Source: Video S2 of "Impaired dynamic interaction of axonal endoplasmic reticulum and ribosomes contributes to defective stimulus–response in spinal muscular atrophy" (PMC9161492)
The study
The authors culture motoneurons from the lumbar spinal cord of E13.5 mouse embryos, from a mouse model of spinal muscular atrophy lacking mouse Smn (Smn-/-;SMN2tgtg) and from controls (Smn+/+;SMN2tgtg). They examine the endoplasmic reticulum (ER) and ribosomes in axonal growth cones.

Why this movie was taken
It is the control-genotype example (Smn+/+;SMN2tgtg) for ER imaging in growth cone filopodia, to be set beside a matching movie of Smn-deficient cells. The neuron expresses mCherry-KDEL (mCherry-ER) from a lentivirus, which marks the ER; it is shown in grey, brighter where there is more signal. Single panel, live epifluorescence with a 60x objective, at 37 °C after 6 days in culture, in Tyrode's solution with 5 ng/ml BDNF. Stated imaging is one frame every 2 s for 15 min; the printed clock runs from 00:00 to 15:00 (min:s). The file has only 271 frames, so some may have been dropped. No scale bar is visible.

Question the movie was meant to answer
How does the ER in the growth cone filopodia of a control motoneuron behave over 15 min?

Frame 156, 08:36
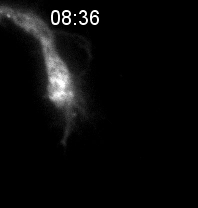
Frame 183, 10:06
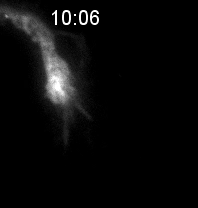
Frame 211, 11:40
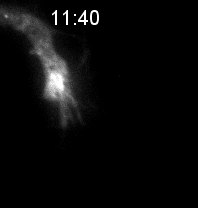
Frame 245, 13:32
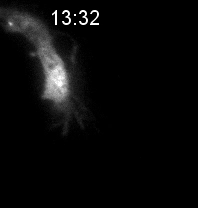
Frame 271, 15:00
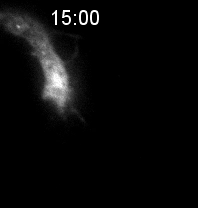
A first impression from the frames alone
Filopodial ER segments look detached from the core, with the far part brighter than the base. Seen: at 09:22 and 10:40 short ER strands lie in the sideways territory with little visible signal linking them to the core. At 14:32 a bright, straight segment lies well ahead of a dim gap. The forward strand at 06:00 shows a similar dense far stretch beyond a thin base. Known: ER is normally a continuous network but can fragment locally. Inference: ER may be stranded as an island when the rest withdraws, be pulled out by local anchoring, or remain joined by a tubule too thin or too far out of focus to see. An isolated store would matter for local calcium and protein synthesis.

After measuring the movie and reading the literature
ER strands whose base fades from view
In one nerve cell's growing tip, endoplasmic reticulum in thin side projections can look brighter far out than near its base, but the movie cannot show whether the faint stretch is a real break or a thin link lost in the glow of the cell body.

The test that would settle this did not. I traced each sideways ER strand back toward the growth cone core: 0 of 41 frames showed a link above the control, even where the eye sees a continuous streak. But the test misses about half of added tubules of 20 grey levels and over 90% of those of 10. Absence of a link is therefore not evidence of a break, and joining is not measured either.

What is seen is narrower. In one cell, three sideways episodes (about 09:22, 10:40, 14:32) have a far part that stands out more from its surroundings than the base does. At 14:32 the segment is 33-40 grey levels above background while its straight line back to the core is near zero. The fourth example, the forward strand at 06:00, is not detached: it has a thin base and is joined in 9 of 9 frames.

By eye the 14:32 strand is continuous at frames 257-261 and looks cut at 262-264, about 10 s, then less so as it swings sideways. Profiles still dip at 265-270, so rejoining is an impression. A dim ridge lies to the side of the straight line in the cut-looking frames, but mostly fails the stricter control. The summed signal stays within 488-568 while the strand shortens and brightens, which tilt, packing of lumen contents or a sealed piece would all give.

One of five other movies has a similar brighter far bar, in Video S1, with a neck far above background. None of five showed a cut-off piece in sampled frames, a weak absence.

In the source paper, Fig. 1a shows this cell and quantifies motion only. Fig. 2b has one SMN-rescue cell whose far bar looks separate at 3.75 min under hard contrast; it is not discussed. The supplement's legends do not mention breaks.

Neuronal ER that thins and gathers into dense regions within seconds while staying continuous is published, with photobleaching. Reversible fission after strong stimulation is also published, as are some axonal gaps. I judge a hidden link about 80% likely, by inference from the joined examples and the poor visibility beside the core. Focus, anchoring and continuity are untested; z-stacks or photobleaching are needed.

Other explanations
1. Brief true fission and re-fusion, about 12%. For: no measurable link in 41 sideways frames, far signal kept, reversible neuronal ER fission exists. Against: test too insensitive to count as absence; dim ridge; no beads.
2. Lasting stranded island, about 3%. For: the same failed link test; the source paper's Fig. 2b SMN-rescue row has a far bar that looks separate at 3.75 min. Against: streaks continuous by eye before the late and 10:40 episodes; by 5 min the Fig. 2b bar appears linked by faint signal.
3. A separate overlapping projection, about 5%. Against: smooth frame-to-frame motion.
4. Local anchoring or actin pull thickening the far ER: can go with any of these; actin dependence of ER motion is reported but actin is not imaged here. Tilt or lumen shift fits the conserved sum equally well.
5. Display clipping alone: no, gap rows lie in halo of roughly 20-45 grey levels.

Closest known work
Nearest: PMC2248189 (opened): lentiviral KDEL marker in live neurons; ER thins and coalesces into dense regions within seconds, with no fragmentation seen and continuity shown by photobleaching. Same: lumenal marker, thin and dense stretches in seconds. Differs: cortical neurites, continuity tested. Left as new: only the setting, motoneuron growth cone filopodia.
PMC2668765 (opened): reversible ER fission after NMDA or glutamate in hippocampal neurons, tested by FRAP; differs in place, stimulus and bead form.
PMC5576921 (opened): fly motor axons; discontinuity in about 10% of wild-type or mutant axons by serial EM, longer in mutants; differs in axon shafts.
PMC3907062 (opened): STIM1 and filopodial calcium entry; no ER breaks in passages read.
PMC6876568 (abstract only): reticulon-driven fission of elongating ER branches.

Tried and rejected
Minimum-cost path: jumps to neighbouring strands. Straight-axis profile: overstates gaps when the base bends and dips beside the core flank. General-halo null: too lenient. Null beside the core and flexible-path test: strict because the left flank has its own edges (a check null 95th percentile 14.4), and insensitive. Base width fits often hit the offset bound, so defocus is not shown. No fixed speck found for focus tracking. Early frames 163-167 mixed strands. My first draft said the late strand was 'joined again'; a check does not support that as a measurement.

